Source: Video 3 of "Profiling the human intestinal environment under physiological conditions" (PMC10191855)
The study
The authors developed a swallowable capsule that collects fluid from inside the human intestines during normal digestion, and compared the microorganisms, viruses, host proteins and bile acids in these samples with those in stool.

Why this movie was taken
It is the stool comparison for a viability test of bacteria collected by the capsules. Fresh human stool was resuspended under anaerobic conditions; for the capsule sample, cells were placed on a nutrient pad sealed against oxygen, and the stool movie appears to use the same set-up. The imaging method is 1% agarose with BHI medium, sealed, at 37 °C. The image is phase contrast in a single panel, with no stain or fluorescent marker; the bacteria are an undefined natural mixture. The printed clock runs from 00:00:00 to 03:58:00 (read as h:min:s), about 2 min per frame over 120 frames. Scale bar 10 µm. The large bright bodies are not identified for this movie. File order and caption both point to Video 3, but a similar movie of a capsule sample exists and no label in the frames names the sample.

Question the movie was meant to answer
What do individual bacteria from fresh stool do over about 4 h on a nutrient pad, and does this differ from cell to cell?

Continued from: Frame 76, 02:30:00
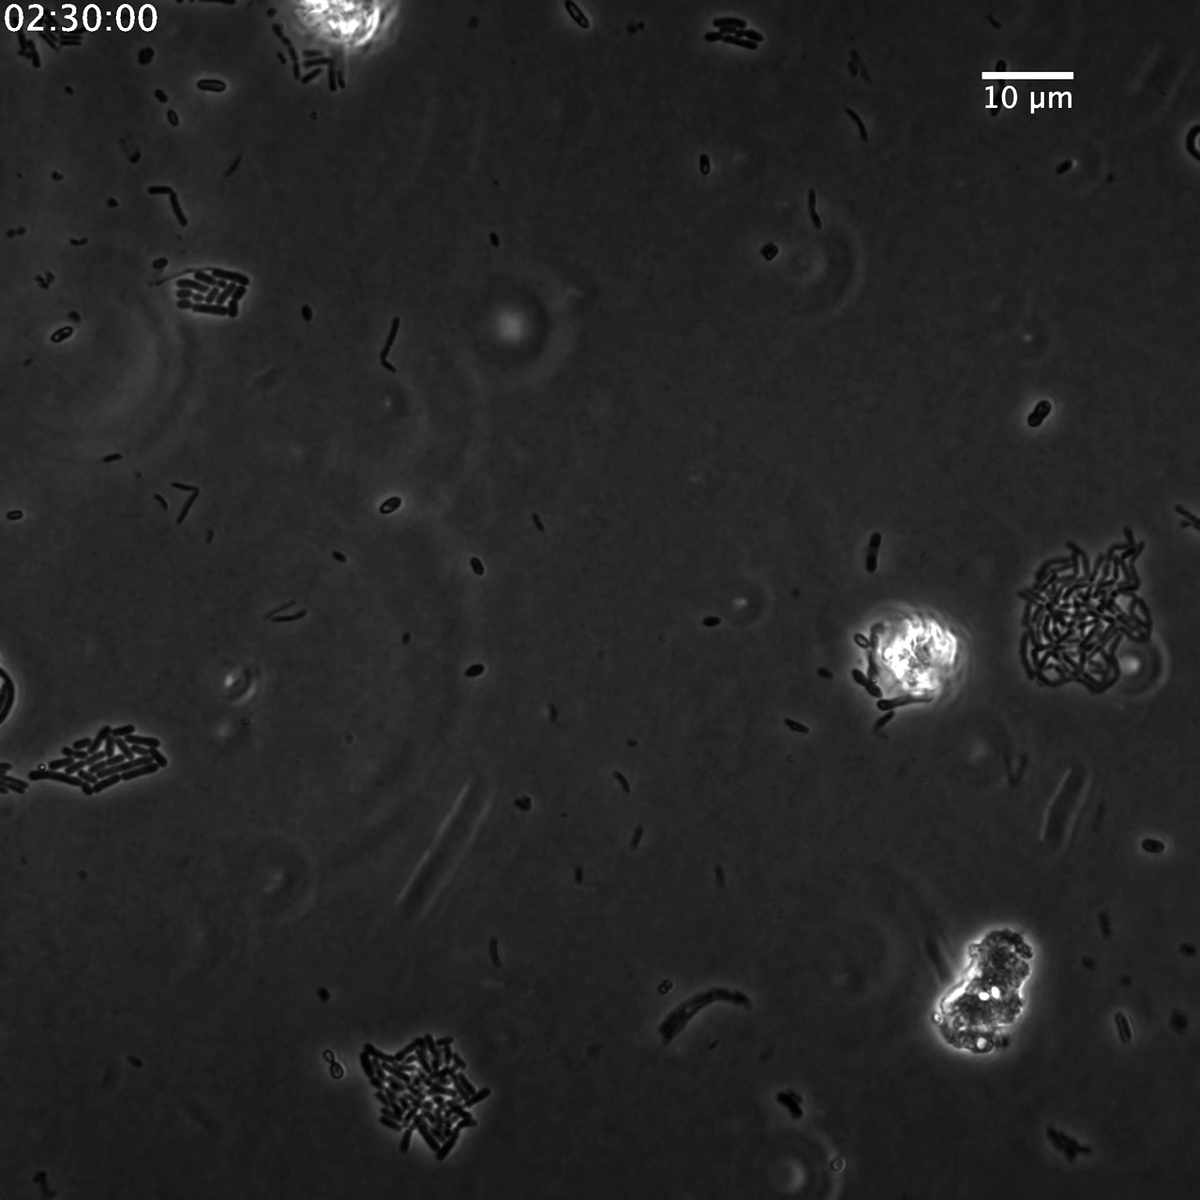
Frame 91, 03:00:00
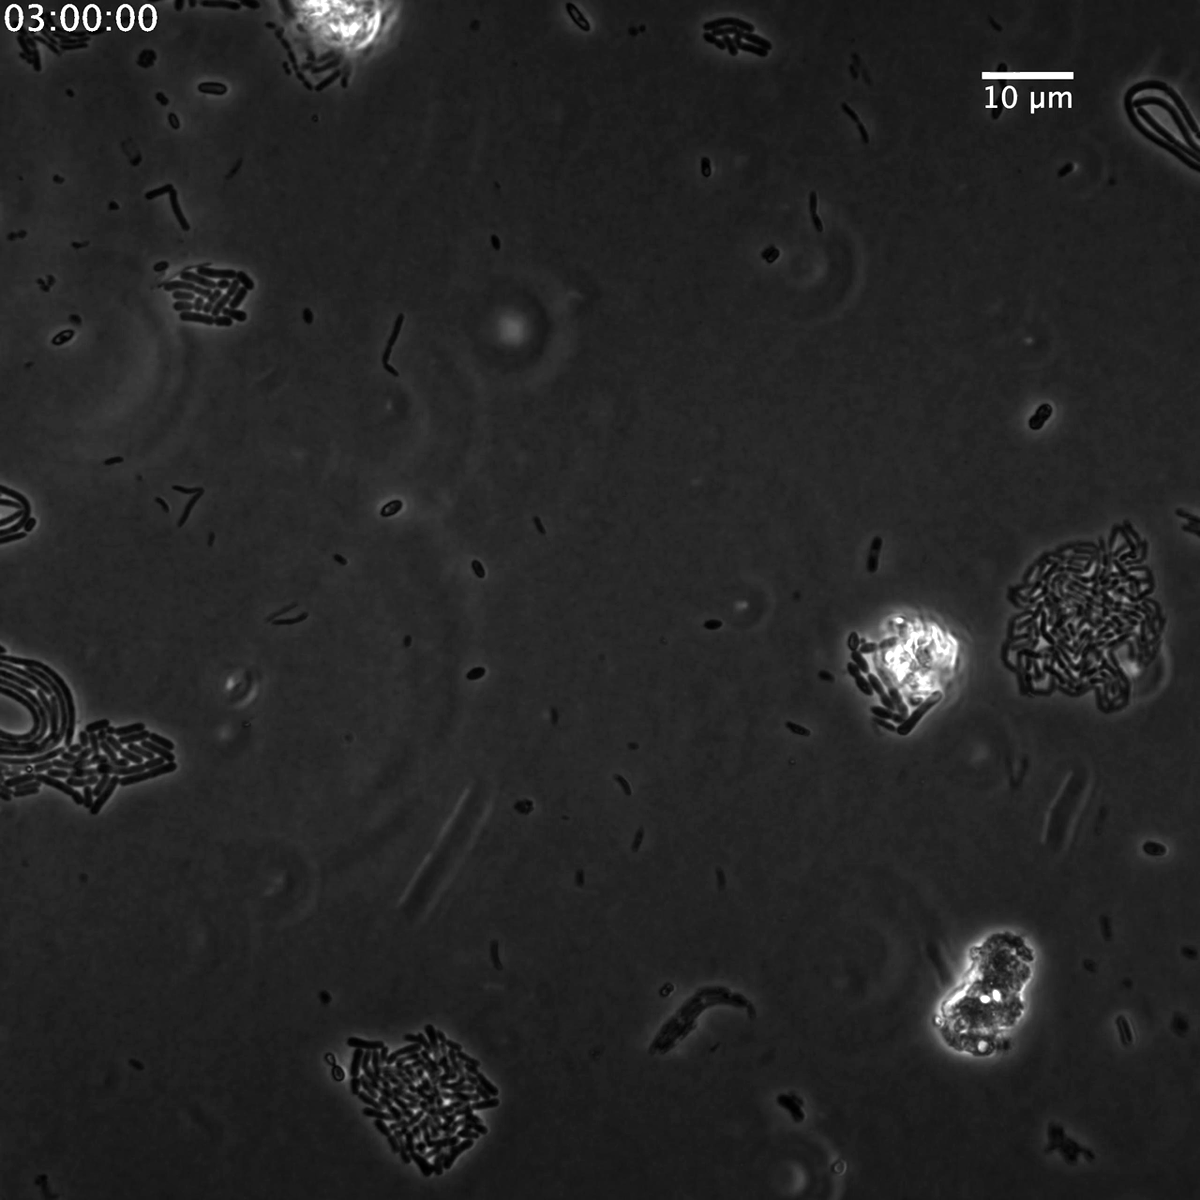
Long, thread-like bacteria now grow in from outside the field, showing a lineage that elongates without letting its cells scatter. At the left edge, one arc becomes several nested, parallel strands and meets the raft by about 02:58; a second loop enters above it at about 02:50, and at the upper right a hairpin pushes inward. Cells that elongate all along a thread, but stay joined or do not divide, would lengthen it until it buckles and folds on itself. Only a few breaks and free ends are resolved, so chains and true filaments both remain possible. When the second loop reaches a short, inert cell at about 02:54, that cell turns aside, which shows that these threads can push.

The raft also gains by merger: a separate group of rods that had been growing at the left edge touches it at about 02:36 and then packs in with it.

The lineage on the round body now clearly gains cells: its few ovals become two staggered rows along the surface by about 02:50. This restores growth and division as a likely contributor, though some cells may still be emerging from beneath the body.

The angular colony rounds out by about a third in area and the lower-left fan packs into a dense patch. One large, isolated oval does not grow but keeps brightening inside, which could be a maturing endospore or a vacuole. Most isolated ovals and the two-lobed cell remain inactive after three hours.

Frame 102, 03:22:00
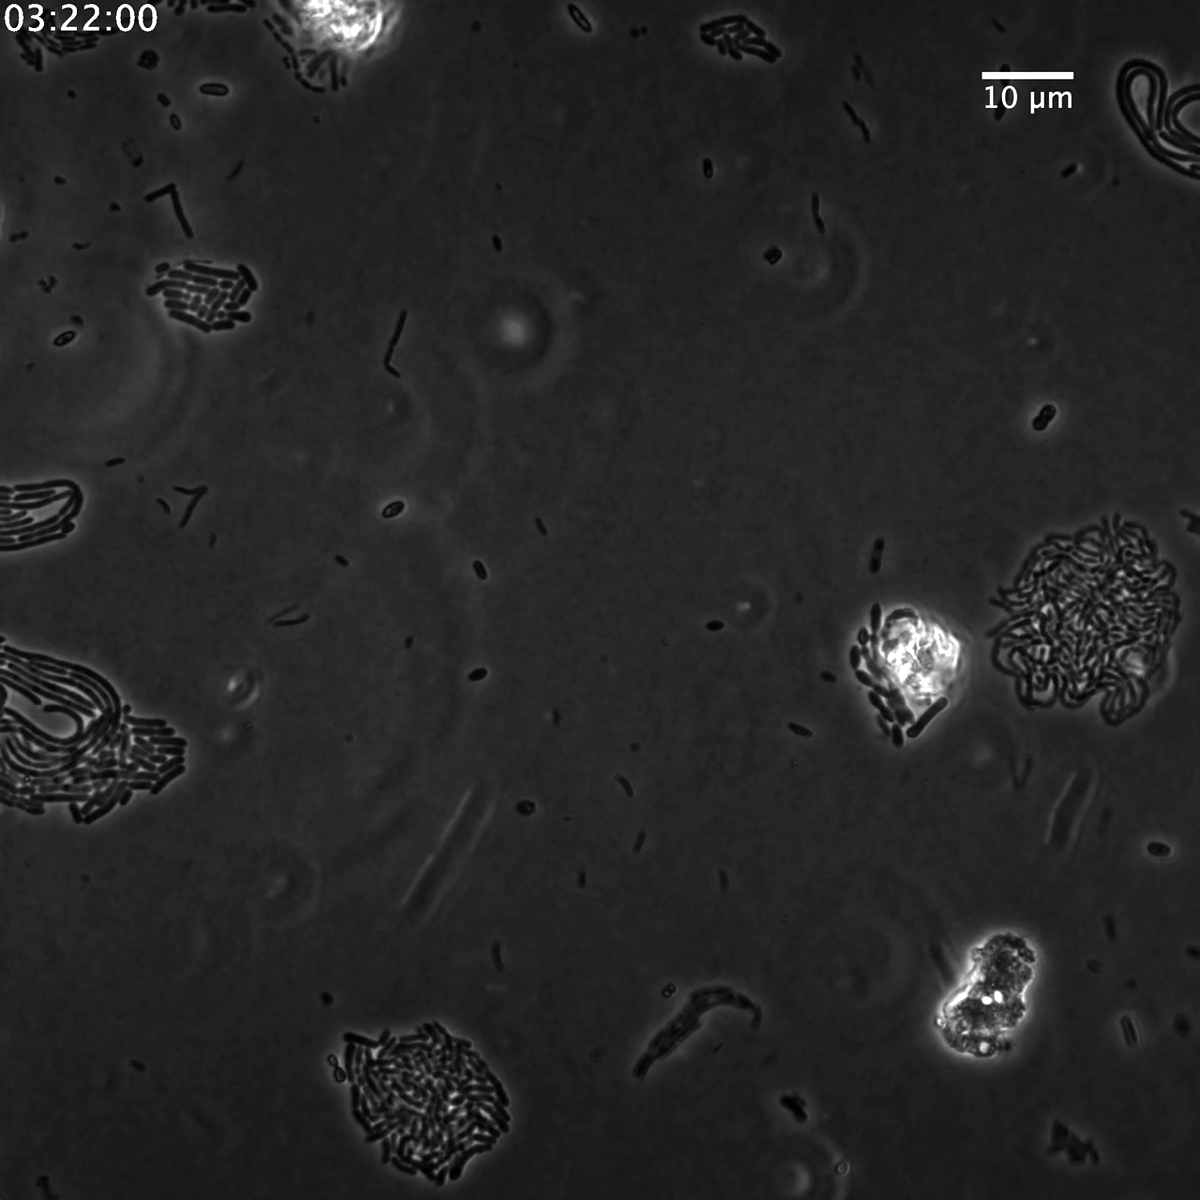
The threads cover ground fastest, and they now press hard on the raft they have already reached. At the left edge, nested strands lengthen and flatten against the raft, whose rods shift outward by about 1 µm and stack into a blunter end. The threads probably lengthen all along their bodies, so strands confined by the pad and by each other have to slide, bend and press on their neighbours. By 03:22 several strands show joints, which favours chains of unseparated rods over undivided filaments. The separate hairpin above reaches farther inward, and the upper-right loop widens.

Growth rates are diverging. The angular colony adds about 30% in area, a doubling time near 60 min and slower than its roughly 40–45 min in the first two hours; the lower-left disc has slowed similarly. The small upper-left bundle still doubles in under 50 min. The pad as a whole is therefore not exhausted; crowding, local depletion or cells leaving the focal plane probably hold back only the big colonies.

An inert oval beside the upper-left bundle, unchanged for three hours, loses more than half its contrast between 03:06 and 03:08, leaving a pale, shrunken remnant. Abrupt lysis fits this best; phage, autolysis or earlier damage could each be the cause. A dark cell can thus be close to failure without showing it.

The round-body lineage spreads along that surface, and the curved family extends a slender tip. Most isolated ovals and the two-lobed cell still do not grow.

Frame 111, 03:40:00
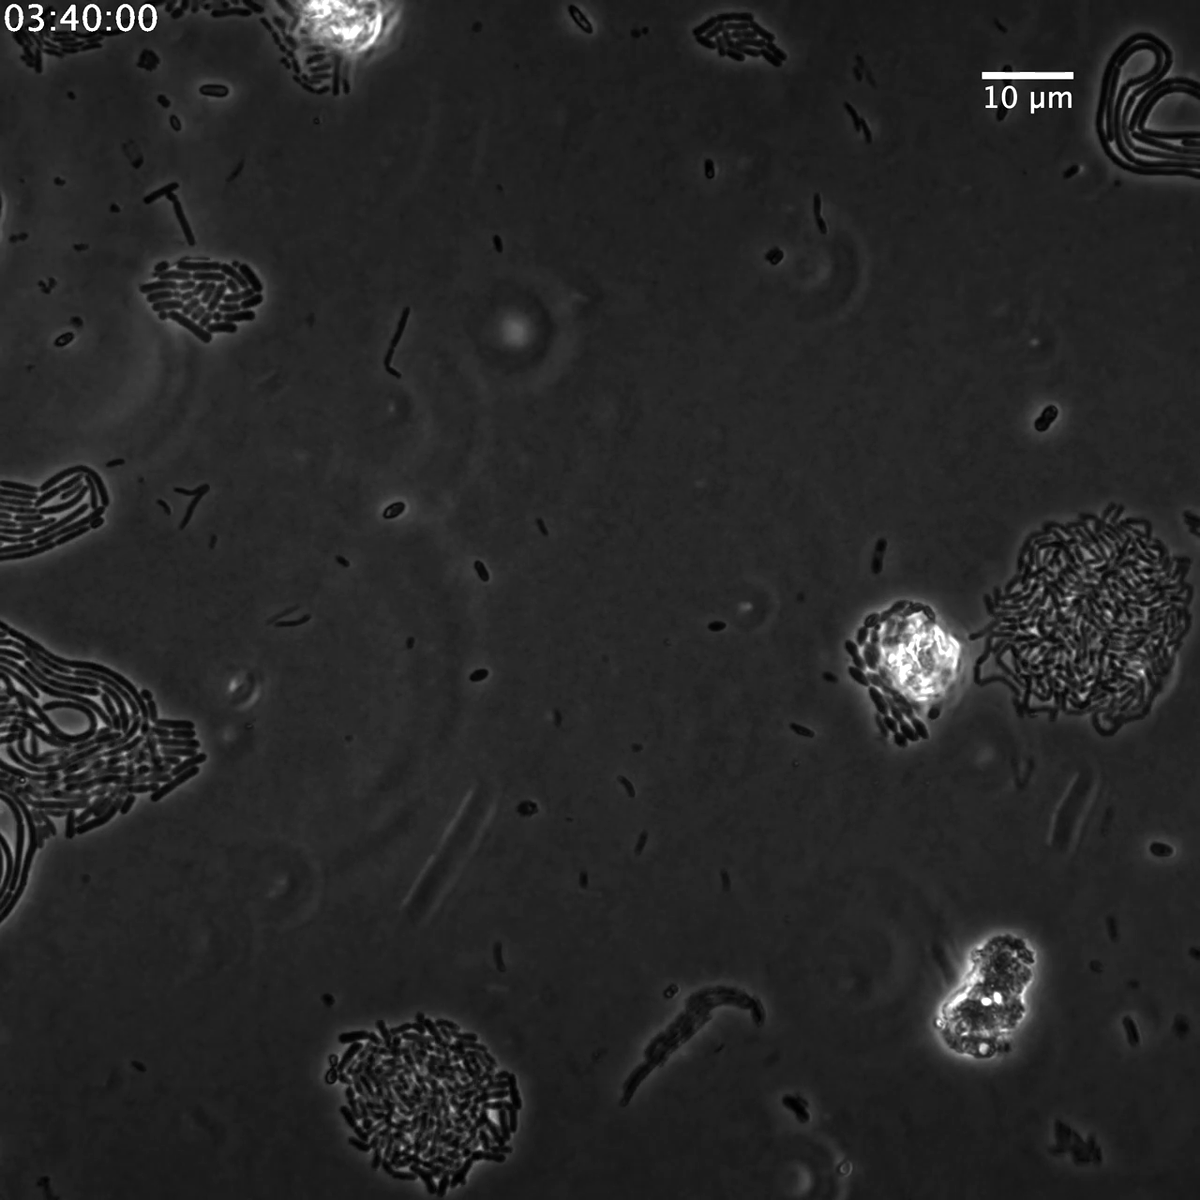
The threads keep elongating within a confined layer, so their growth turns into bending and pushing. A further loop of nested strands enters at the left edge below the raft from about 03:32 and reaches it by 03:40. The raft's blunt end moves about 2 µm outward, probably driven both by its own growth and by the strands pressing behind it. The hairpin above and the upper-right loop advance by 2–3 µm too.

The angular and lower-left colonies each gain about a fifth in area, doubling in a little over an hour, while the small upper-left bundle gains nearly 30%, so the big colonies still lag. The angular colony fills most interior gaps while flexible strands bow from its margin to within about 1 µm of the round body, which suggests that its cells also stay linked. On that body, the ovals stack into denser rows; the rod beneath it swings until only one end shows, so it is probably tilted up. Beside the upper-left bundle, the L-shaped pair becomes a T as one arm lengthens past the junction; it is now about six times its starting size, steady growth rather than a late start.

An isolated rod to the right of the irregular body loses its pale central stripe and part of its bright rim between 03:34 and 03:36, probably another cell losing its contents. Conversely, an oval inert for three hours begins to elongate, so lag can end very late. Most other isolated ovals and the two-lobed cell remain inactive.

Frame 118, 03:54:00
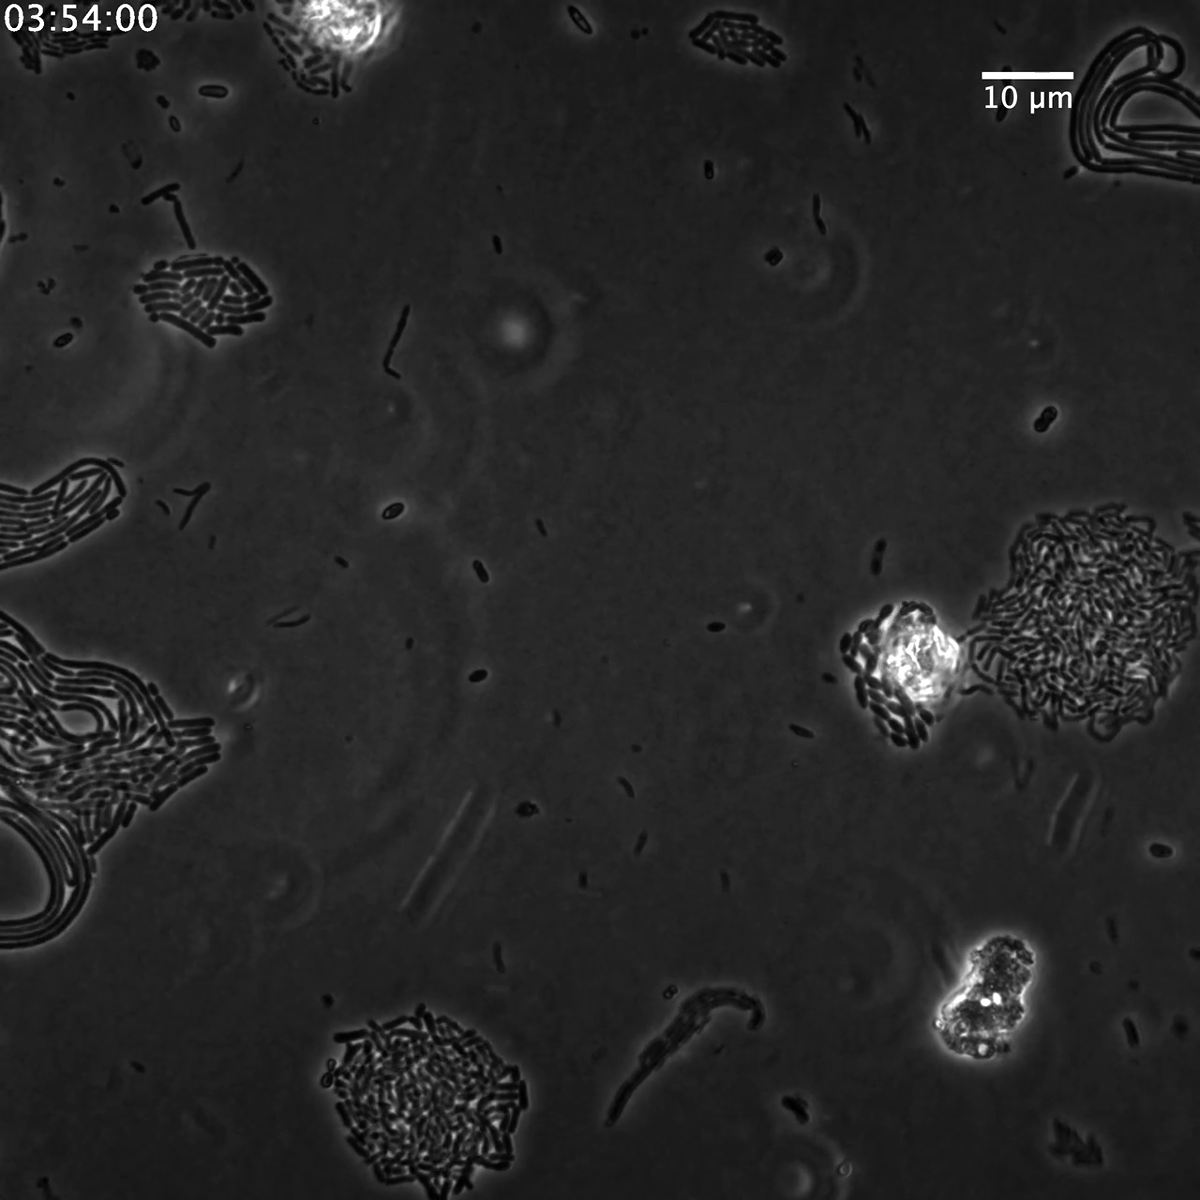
The growing lineages are still building biomass almost four hours in, and the threads still gain ground fastest. The loop below the raft pushes inward about 7 µm in 14 min, then bows into a wide arc of parallel strands pressed against the raft. Each strand probably lengthens along its whole body, so it buckles outward where the pad is free and slides along its neighbours where it is not. The raft's blunt end advances only 1–2 µm, while the upper-right loop widens by about 3 µm and its inner strands shift to look crossed.

The angular colony's marginal strands touch the round body at about 03:44, where one bowed strand opens at its bend into two free ends, as a chain would if two linked cells parted; the strands then fold into packed rows. Its area and that of the lower-left disc rise only about 10%, partly because both are reaching the edges of the view. The smaller upper-left bundle gains about 20%, which keeps its doubling time near 50 min, so the medium still supports growth. The curved family's slender tip extends by about 2.5 µm. No colony clearly stops growing.

The two-lobed cell and most isolated ovals remain unchanged. They could be dead, dormant or unsuited to BHI; inactivity here cannot distinguish these.

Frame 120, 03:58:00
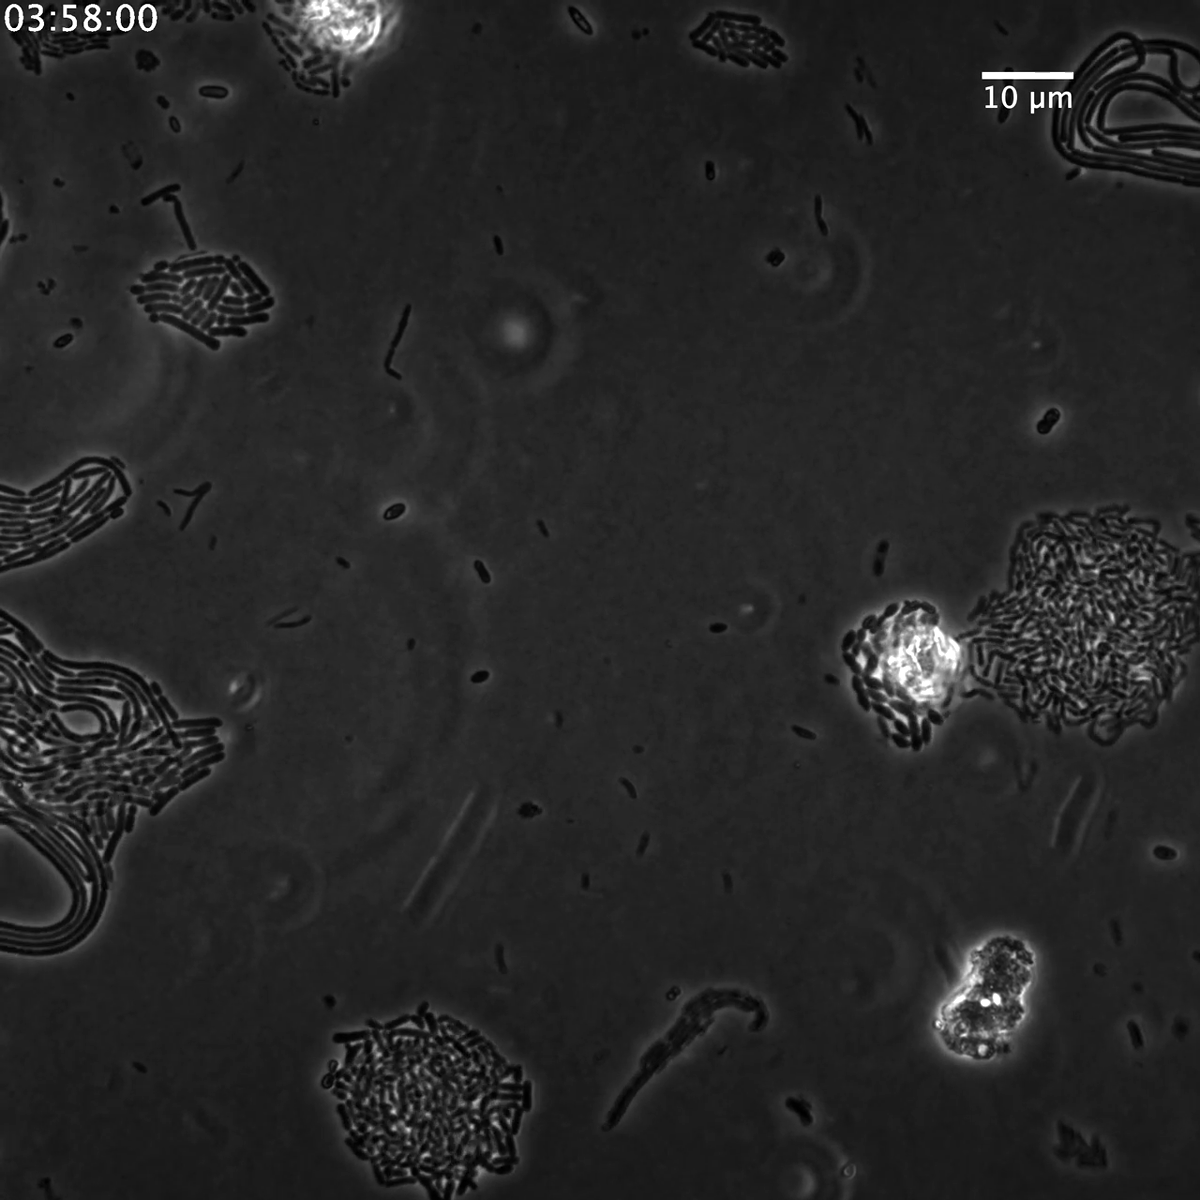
The threads are still elongating when the movie ends, and they make the largest moves within 4 min. The loop below the raft bulges outward by nearly 2 µm and stretches into a tilted oval, at about 0.4 µm per min close to its earlier pace, while the upper-right loop advances about 2 µm, faster than before. Many linked cells each adding a little length would sum along a thread, so a loop can advance far faster than any single rod grows. The raft's blunt end barely moves. The small upper-left bundle still adds about 6% in area, what a 50-min doubling time predicts, whereas the two big colonies add only about 2%, partly because they run against the edges of the view.

Over four hours, then, cells from one stool sample diverged in four ways: some restarted within 30 min and kept dividing; others grew alone and slowly, or started late; a few failed abruptly, including a rod that had first grown; and most isolated ovals, with the two-lobed cell, never visibly grew. Growth proves the first groups viable, at least for a time; inactivity on BHI does not prove the rest dead.

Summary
Stool bacteria hold different reserves and damage, so warmth, BHI and exclusion of oxygen restart only some of them. At 00:00 the community is mostly single phase-dark cells. By 00:30 the angular cluster and the lower-left fan are elongating, and by 01:30 several families have become microcolonies. A lineage emerges on the round body at about 01:40 and forms rows of ovals by 02:50. Threads enter from outside the field at about 02:30, so their restart time is unknown; they then fold into nested loops and press on the left-edge raft, which has also merged with a second rod family.

Each lineage takes a shape probably set by how its daughters separate, stick and push: a disc of rods, a bundle, a slender spindle or loops. The two biggest colonies double in about 40 min at first and about 60 min after 03:00, while the small upper-left bundle keeps to roughly 50–60 min to the end. Slowing is therefore local, probably from crowding or nearby depletion, although outline area is a rough measure. Several cells lose their contents abruptly, and many never visibly grow.

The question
Individual stool bacteria differ clearly. Some start within 30 min and build colonies (00:30, 01:30, 02:30). Of roughly 80 isolated bodies, at least eight grow slowly: the rod just above the upper-left bundle becomes an L and then a T, over six times its starting area, and the rod below and right of the bundle bends and reaches about 2.7 times its starting area. One inert oval begins to elongate only after about 03:20. The two-lobed cell and many ovals stay inactive throughout. The movie answers the cell-to-cell question clearly for growth, but only partly for viability, because inert cells may be dead, dormant or unsuited to BHI. A mixture is expected: in fresh stool from eight healthy adults, cells sorted as live, injured and dead gave about 38, 29 and 34% of sequence reads (PMC7993147). The movie cannot identify taxa, give a representative viable fraction from one field, or give a controlled comparison with capsule fluid.

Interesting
1. Growth did not guarantee survival. The thick rod above the round body lengthened from 4.3 to 5.4 µm, then at 02:08 lost its bright rim within 2 min, split internally into two dark blocks and shrank. One of a stout pair failed at about 01:16, an inert oval abruptly paled at 03:08, and another rod lost contrast at 03:36. The steps are certain and a focus change is unlikely, because the two-lobed cell stayed constant; lysis is likely, its cause (autolysis, phage, residual oxygen) unknown. A membrane-integrity dye would test it.

2. The round-body lineage spreads along that surface. The body could supply nutrients or attachment, or simply have hidden the founders. Growth is likely; a benefit from the body is a guess. Focal stacks, and growth rates of the same taxon on and off such bodies, would separate these.

3. Threads fold into parallel loops and appear to push the raft. Incomplete daughter separation would let one lineage claim space mechanically. Folding is certain and linked rods are likely. Pushing is supported by a short inert cell that turned aside as a loop reached it at about 02:54, though the raft's movement also includes its own growth. Membrane staining would show cross-walls; tracking rafts with and without thread contact would test pushing.

